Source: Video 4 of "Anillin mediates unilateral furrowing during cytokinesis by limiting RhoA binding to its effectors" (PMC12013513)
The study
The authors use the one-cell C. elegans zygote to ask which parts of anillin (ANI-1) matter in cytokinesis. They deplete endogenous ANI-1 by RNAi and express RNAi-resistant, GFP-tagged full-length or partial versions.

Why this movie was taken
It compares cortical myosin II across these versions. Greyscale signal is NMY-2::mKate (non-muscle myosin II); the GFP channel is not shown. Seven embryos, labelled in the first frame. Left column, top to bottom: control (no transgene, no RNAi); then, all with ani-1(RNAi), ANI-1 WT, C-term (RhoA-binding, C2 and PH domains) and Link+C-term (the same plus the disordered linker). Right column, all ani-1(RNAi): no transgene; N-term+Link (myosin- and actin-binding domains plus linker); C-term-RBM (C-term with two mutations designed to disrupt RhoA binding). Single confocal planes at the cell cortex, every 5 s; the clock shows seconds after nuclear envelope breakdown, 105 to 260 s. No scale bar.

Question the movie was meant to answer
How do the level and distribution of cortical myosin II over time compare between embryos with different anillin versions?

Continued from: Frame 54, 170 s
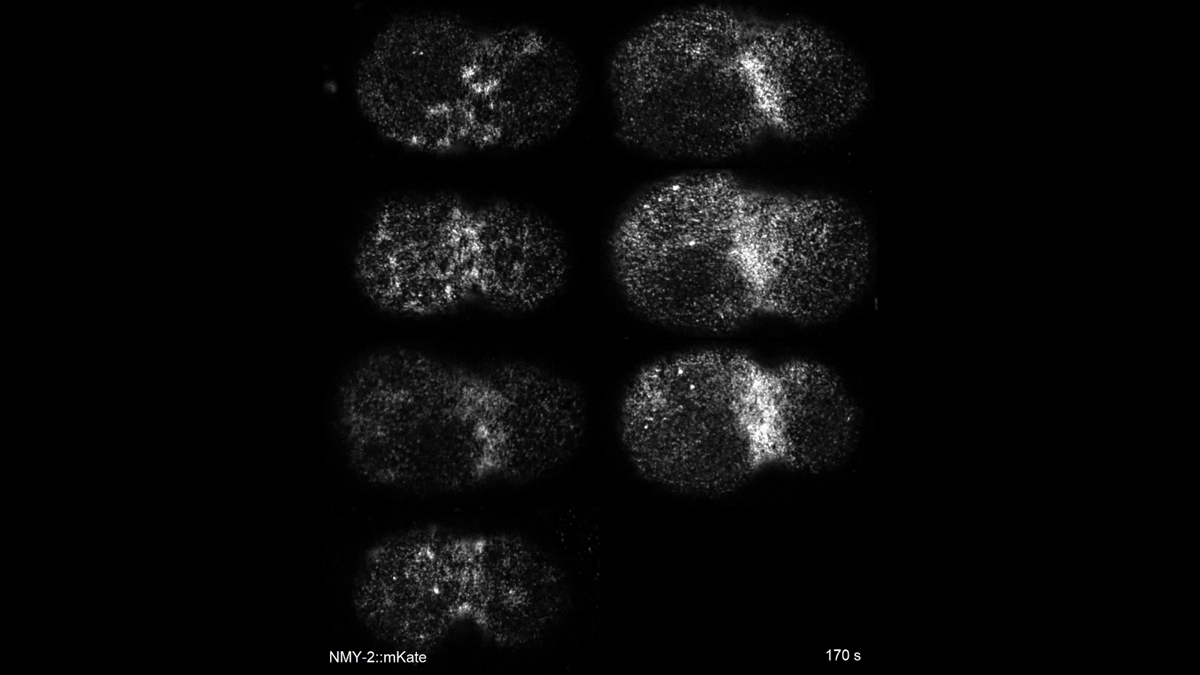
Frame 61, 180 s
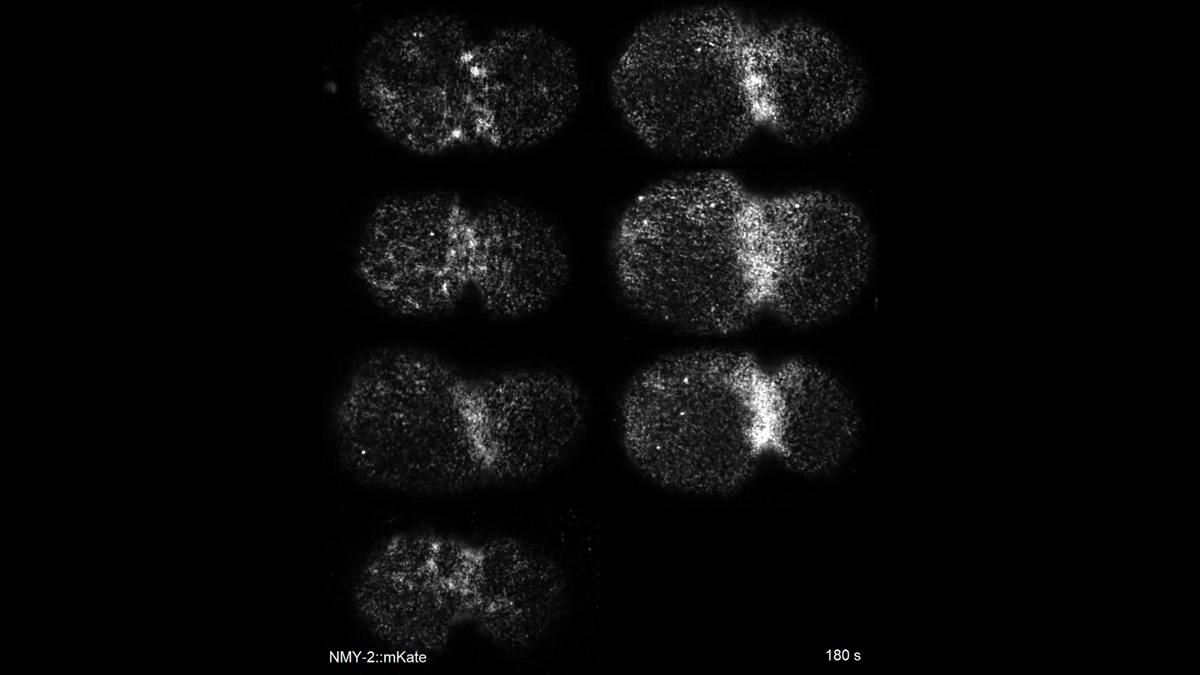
The zygotes are turning equatorial tension into deeper furrows, and in several embryos myosin is being compressed into a narrower zone. C-term-RBM shows this best: its NMY-2 band narrows between deepening notches and stays very bright as anterior myosin thins, consistent with flow feeding the band, though local recruitment may contribute. C-term merges its soft patches into one slim, oblique band within about 5 s and holds it. By 180 s that band is about as bright as the equatorial zone in control, WT and Link+C-term, but clearly weaker than in ani-1(RNAi), N-term+Link and C-term-RBM, although display scaling between embryos is not stated.

Without ANI-1, myosin concentrates toward the more indented side. N-term+Link reshapes its wedge into a more even band, and its anterior streaks continue.

Control now joins the rotation, turning by about 6% of its width every 5 s after lagging until 170 s. It furrows from both sides, with foci lined along the equator and one restored beside a notch. WT's clusters shrink into a thinner equatorial array. Link+C-term deepens its one-sided furrow although the focus carried into it fades; another flares opposite, then dims, so sustained ingression does not need a persistent large cluster.

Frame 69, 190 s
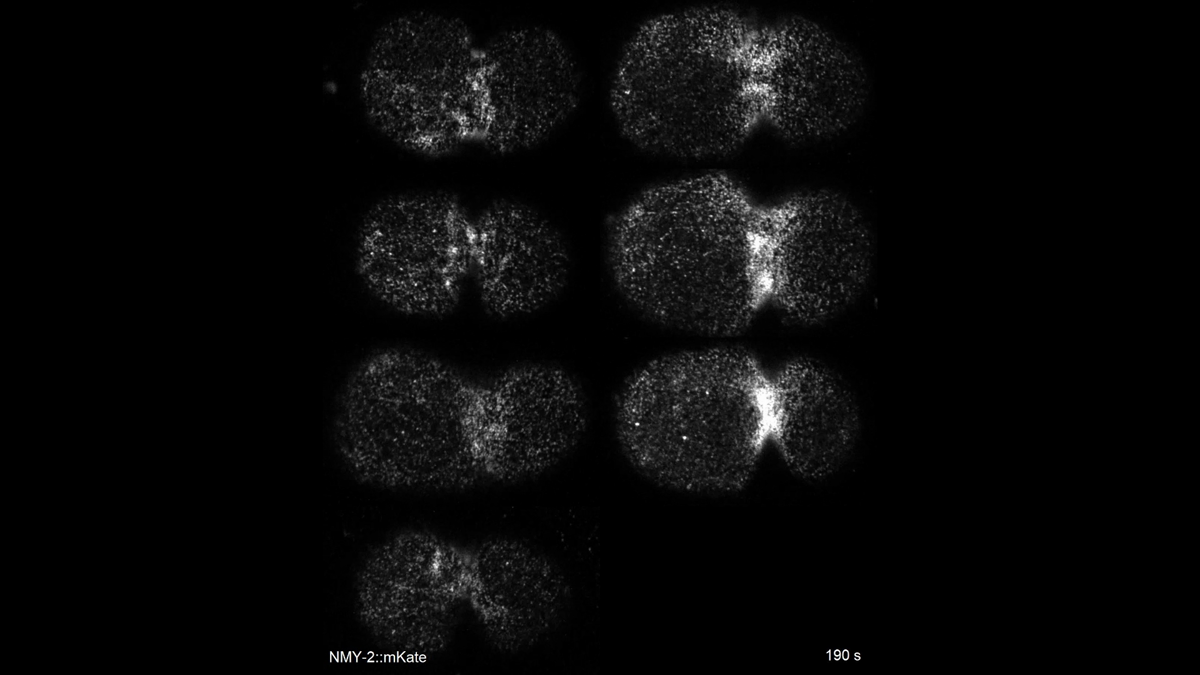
The zygotes keep ingressing, but the amount of myosin in view no longer tracks furrow progress. C-term-RBM narrows most strikingly: its NMY-2 band shortens into a dense waist between deep notches. Its brightness stays level rather than rising, so myosin probably leaves the imaged cortex, by ingression or disassembly, about as fast as contraction concentrates it. N-term+Link first tightens its band, then by 190 s resolves it into two bright patches while anterior myosin thins and its streaks weaken. Coarse concentrations can therefore form here without anillin's C-terminal RhoA-binding region.

Other embryos lose cortical order. Without ANI-1, the strip breaks into separate, dimmer patches as its furrow persists. C-term's slim band loosens into a broader zone, dims by about 15%, and its furrow stays shallow, so its narrowing was transient.

Control's cortex turns faster, by 6 to 9% of its width in 5 s, and carries its bright foci into the deepening notch, leaving an equatorial meshwork and haze that is probably ring myosin below the imaging plane. WT deepens its furrow between lines of small foci. Link+C-term briefly brightens an anterior patch and an oblique streak; both weaken while its furrow deepens.

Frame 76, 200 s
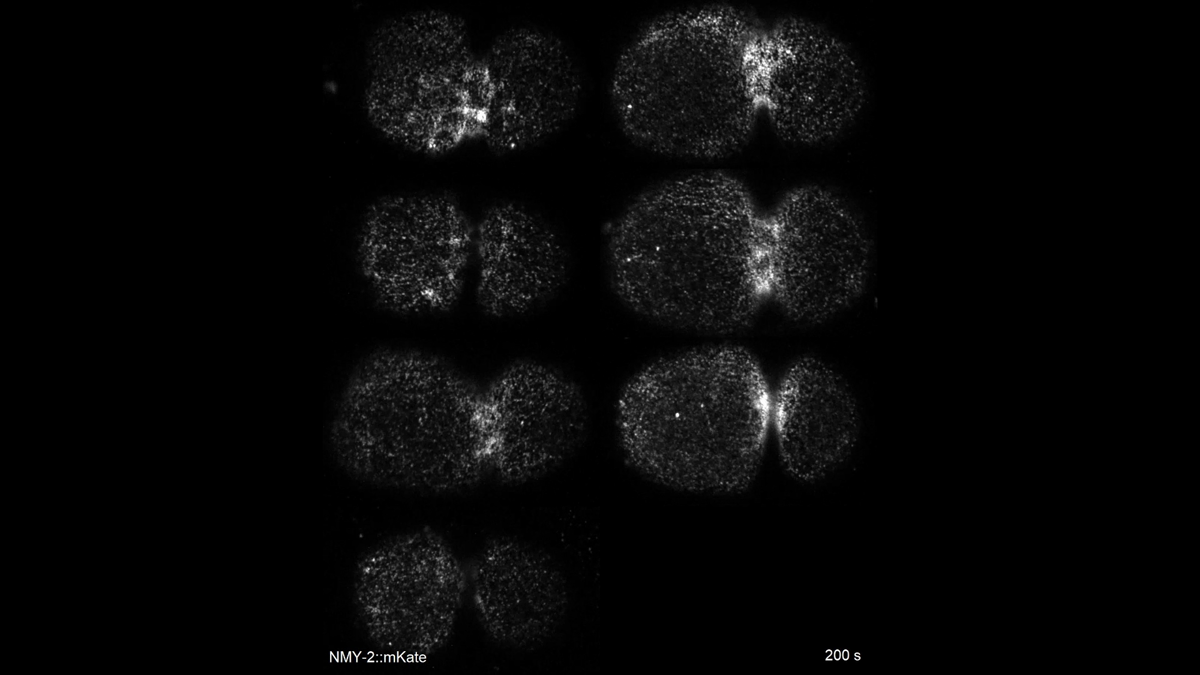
The furrows are now folding the surface out of the imaged cortex in three embryos. WT and Link+C-term open a dark cleft between the future daughters, with only haze bridging it. C-term-RBM follows: its dense waist shortens by 195 s, then splits within 5 s, leaving NMY-2 along both walls. The ring has probably carried the equatorial cortex inward, so lost signal there need not mean myosin disassembly, and the clefts do not show that division is complete. Because ingression is often one-sided, their order may reflect which side faces the objective rather than furrowing speed.

The others keep myosin across the equator. Control's rotation peaks at about 11% of cell width in 5 s, then slows; a bright cluster with a short-lived anterior arm appears at the trailing margin, so some of this myosin probably rotated in from the unseen side rather than assembling there. Without ANI-1, the separate patches merge into a brighter, narrower band, so the earlier loss of order was temporary. C-term also partly recondenses its loose band. N-term+Link tightens its two patches, then disperses them by 200 s as anterior streaks return, so that coarse clustering was brief.

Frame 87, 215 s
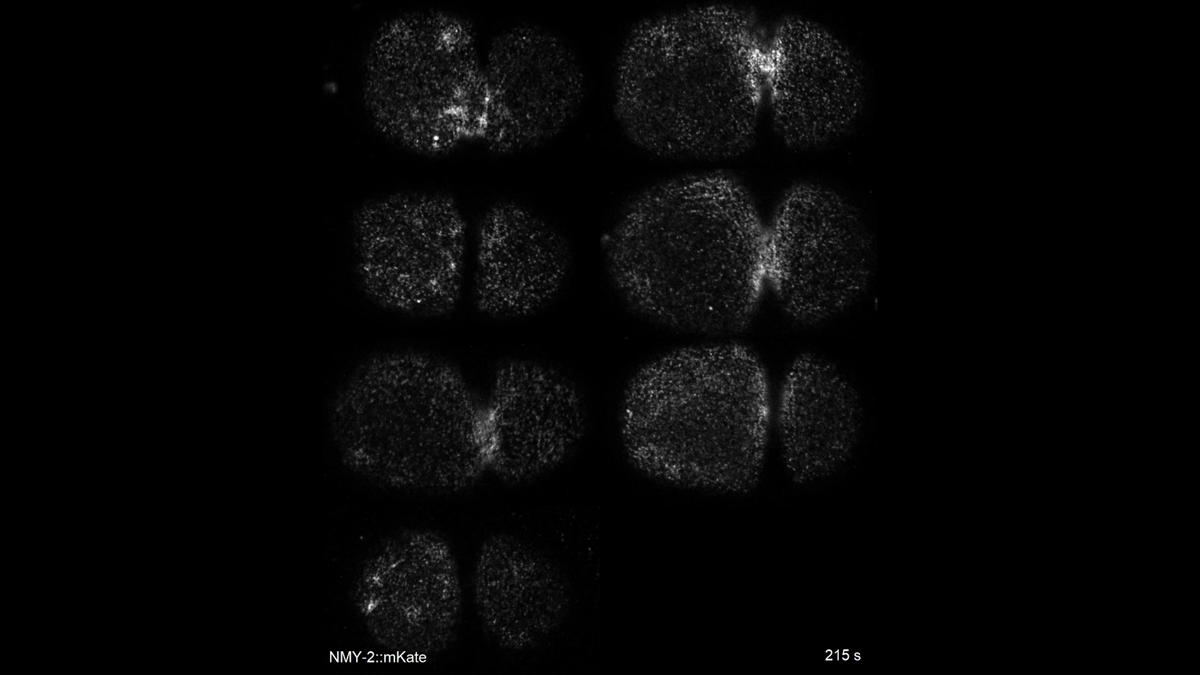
The late zygotes are now folding their equators inward too, while those already cleft lose myosin from their furrow walls. Without ANI-1 and in N-term+Link, the NMY-2 band shortens steadily into an hourglass-shaped waist between deepening notches. C-term condenses its loose band into a dense oblique waist by 210 s as its furrow deepens, so the shallow furrow noted at 190 s reflected delay rather than failure in this embryo.

C-term-RBM fades along both walls of its widening cleft, leaving only a small focus that dims by 215 s; the ring has probably ingressed below this plane while myosin left behind disperses. WT loses its wall-associated clusters similarly.

Clustering continues away from the furrow. Control builds a branched meshwork reaching into the anterior at 205 s, which shrinks as a new anterior patch appears beside the deepening notch. Link+C-term gathers clusters and a thin streak near the anterior pole, consistent with renewed local contractility, possibly RhoA-driven. C-term-RBM shows no comparably large patches.

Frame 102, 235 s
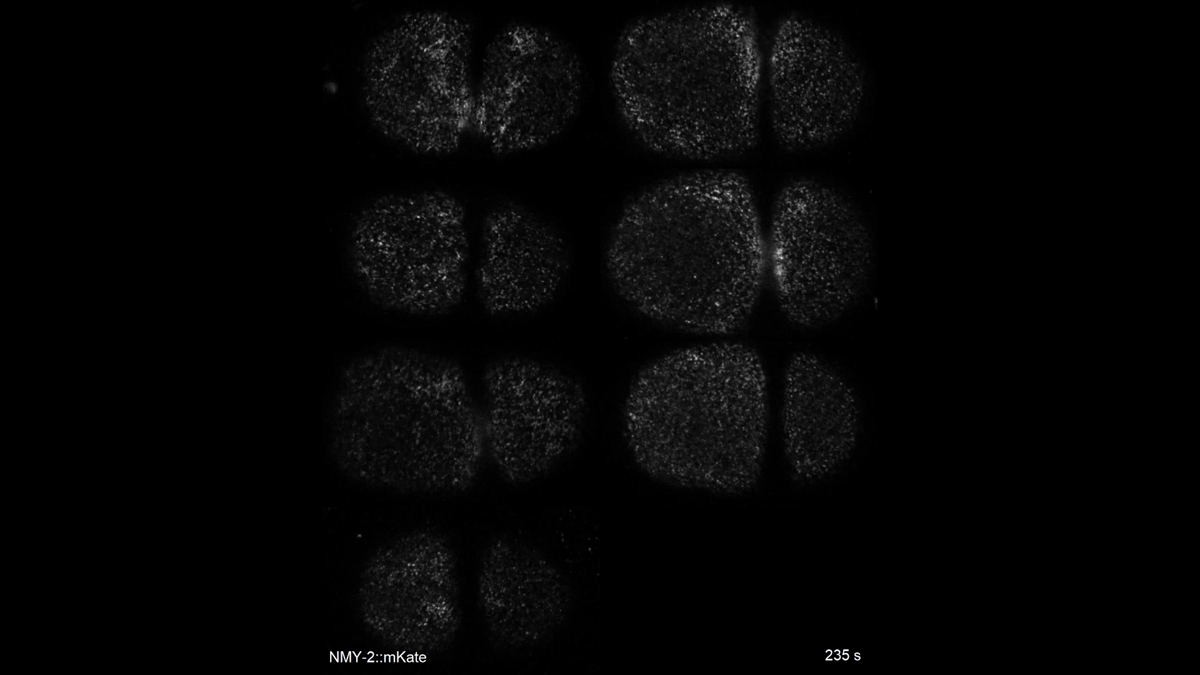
The remaining zygotes are carrying their equatorial cortex inward, while myosin at the surface reorganises. Without ANI-1, the compact NMY-2 waist splits by 220 s into two walls that then fade. N-term+Link tightens its waist further, and only by 235 s does it open into haze with a bright remnant on the posterior wall. C-term's waist dims quickly to faint haze. Some of this loss is probably ring myosin leaving the plane, though disassembly may contribute. Control, with endogenous ANI-1, also clefts late, at about 225 to 235 s, and still has myosin near one margin, so cleft timing does not rank the anillin versions.

Clustering continues outside the furrow. By 235 s control gains broad patches in both halves, including the previously quiet posterior, consistent with renewed local contractility, perhaps RhoA-driven. Link+C-term dissolves its anterior-pole clusters within 10 s, and patches then form elsewhere in the anterior half. C-term-RBM keeps mostly fine, even puncta; WT shows only small foci, so having RhoA-binding ANI-1 does not guarantee large patches at every moment.

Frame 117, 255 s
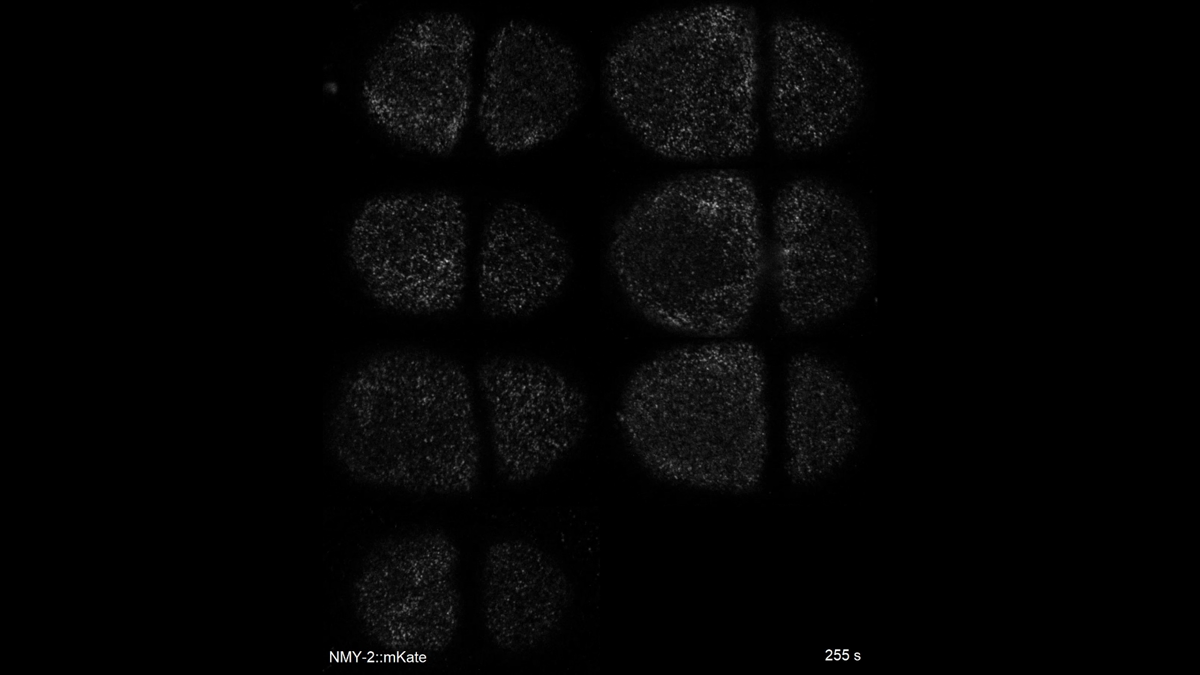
The zygotes are finishing the inward folding of the equatorial cortex, and most of the surface is returning to fine, scattered myosin. Control changes most: its broad NMY-2 patches shift toward the furrow and line both walls by 245 s, then mostly disperse by 255 s as the cleft opens fully. This fits cortical flow into the furrow followed by disassembly or loss from the imaging plane, so the patches were a brief burst. Without ANI-1, the bright anterior wall fades to mostly even puncta, and C-term loses its remaining haze. N-term+Link lags, with its posterior-wall remnant dimming and haze still in the cleft.

Weak clustering continues in some anterior daughters. Link+C-term dissolves its patches by about 245 s, then regains a diffuse one. N-term+Link gathers thin streaks into a patch at 250 s that soon dims, so late clustering, like the earlier clustering, can occur here without anillin's RhoA-binding region. C-term-RBM stays finely punctate until 250 s; by 255 s faint new anterior condensations appear in it, in ani-1(RNAi) and in control.

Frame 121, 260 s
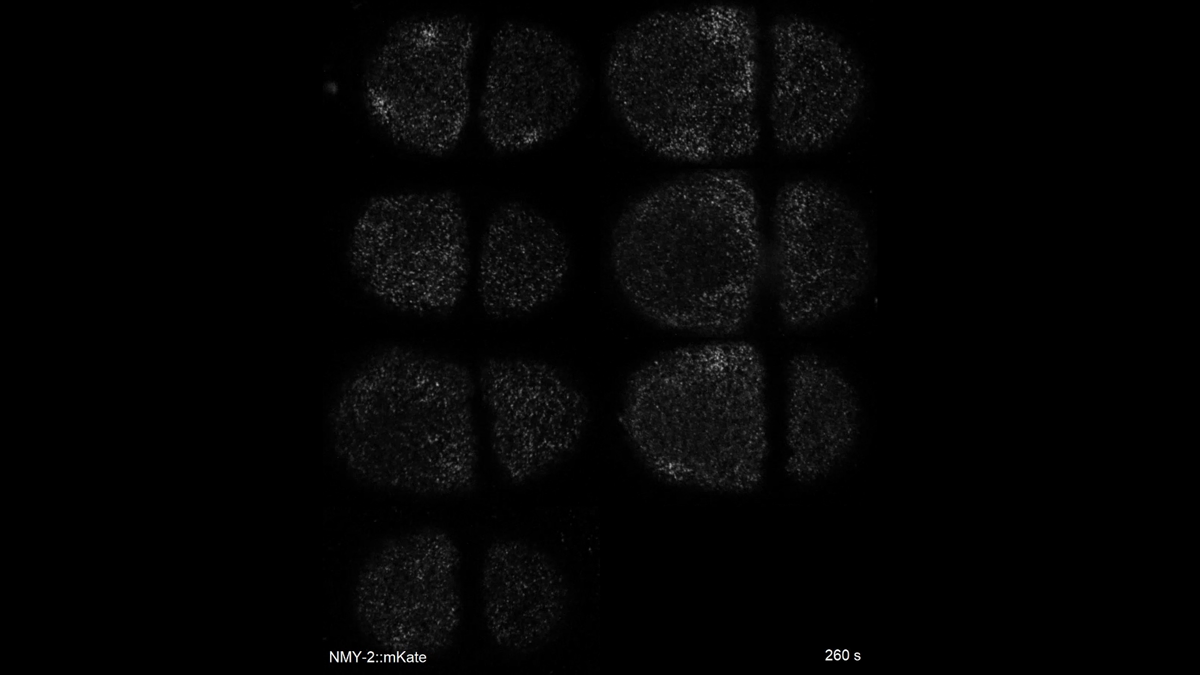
The zygotes' anterior cortex continues another bout of local myosin assembly, while the furrows stay open. Within 5 s, control tightens faint NMY-2 condensations into two distinct anterior patches and a weaker one at the posterior daughter's margin. C-term-RBM forms two anterior patches and ani-1(RNAi) diffuse ones, including one along the furrow wall. The cortex is hardly rotating now, so these probably assemble where they are seen. Such quick assembly from a fine punctate background fits pulsed contractility, which in polarizing zygotes is paced by RhoA pulses (PMC5354522). Clustering can thus occur with little ANI-1 or with disrupted RhoA binding.

N-term+Link instead dissolves its patch and furrow remnant, leaving myosin scattered near both walls. WT and Link+C-term lose their weak patches, and C-term stays mostly fine.

Across the movie, the clearest difference is early equatorial organisation: clusters in control, WT and Link+C-term, and more continuous bands in ani-1(RNAi), C-term-RBM and N-term+Link. Because most cortices rotated strongly in mid-division, a cluster leaving view did not necessarily disassemble. All seven embryos furrowed deeply, but one embryo each cannot establish typical levels or timing.

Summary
Each zygote divides by recruiting myosin II to the equatorial cortex, compacting it and folding that cortex inward. In other work, RhoA drives myosin and actin assembly there, and anillin links active RhoA, membrane and actomyosin. At 105 s, NMY-2 is mostly in scattered puncta, without a ring. Equatorial recruitment is evident by 120 s. By 140 s, control, WT and Link+C-term carry distinct clusters, C-term has soft patches, and the three embryos lacking anillin's RhoA-binding contact form broader, more continuous zones. From about 130 s the cortex also rotates about the long axis, peaking at 10 to 15% of cell width in 5 s; control turns late, mostly at 170 to 200 s. Rotation carries clusters across the equator and out of view, so many apparent gains and losses are transport. Contraction indents the surface from about 155 s. WT, Link+C-term and C-term-RBM open clefts by about 200 s, and the rest by about 220 to 245 s. Fading there need not mean disassembly. By 260 s most surface myosin is finely punctate, with some new patches. These single planes do not show whether division finished.

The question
The movie answers this partly. At 180 s, equatorial myosin in the three embryos without RhoA-binding anillin is about 1.5 to 2.5 times as bright as in control, WT, C-term and Link+C-term, which are similar to one another. Early organisation separates them differently: clustered in control, WT and Link+C-term (120 to 140 s), softer in C-term, smoother in the rest. C-term versus C-term-RBM suggests that RhoA binding limits myosin accumulation, and Link+C-term suggests that the linker promotes clustering. Both are inferences. Clusters also arise without RhoA binding, and there is one embryo per condition, no RhoA readout, uncertain focus and display scaling, and transgene levels are not shown.

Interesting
1. Furrow progress does not follow visible myosin. At 200 s, WT and Link+C-term are cleft with little equatorial signal, while ani-1(RNAi) and N-term+Link keep dense bands. Anillin-depleted zygotes elsewhere enrich myosin faster than their closure speed predicts (PMC10709429), but ring orientation could also contribute. Confidence is low to moderate; end-on imaging with ingression rates would test it.

2. N-term+Link's anterior myosin forms streaks along the long axis (160 to 180 s, and 195 to 215 s). The cortex moves mainly across them, so smearing is unlikely; longitudinal myosin is known in rotating, compressed zygotes (PMC6803361). Whether this fragment promotes alignment is unknown. An actin marker and controlled compression would test it.

3. Anterior patches appear at 255 to 260 s in control, ani-1(RNAi) and C-term-RBM. Pulsed contractility may resume without anillin's RhoA binding, although residual ANI-1 is possible. Confidence is moderate for the patches, low for the mechanism. Longer movies with a RhoA biosensor and confirmed depletion would test it.

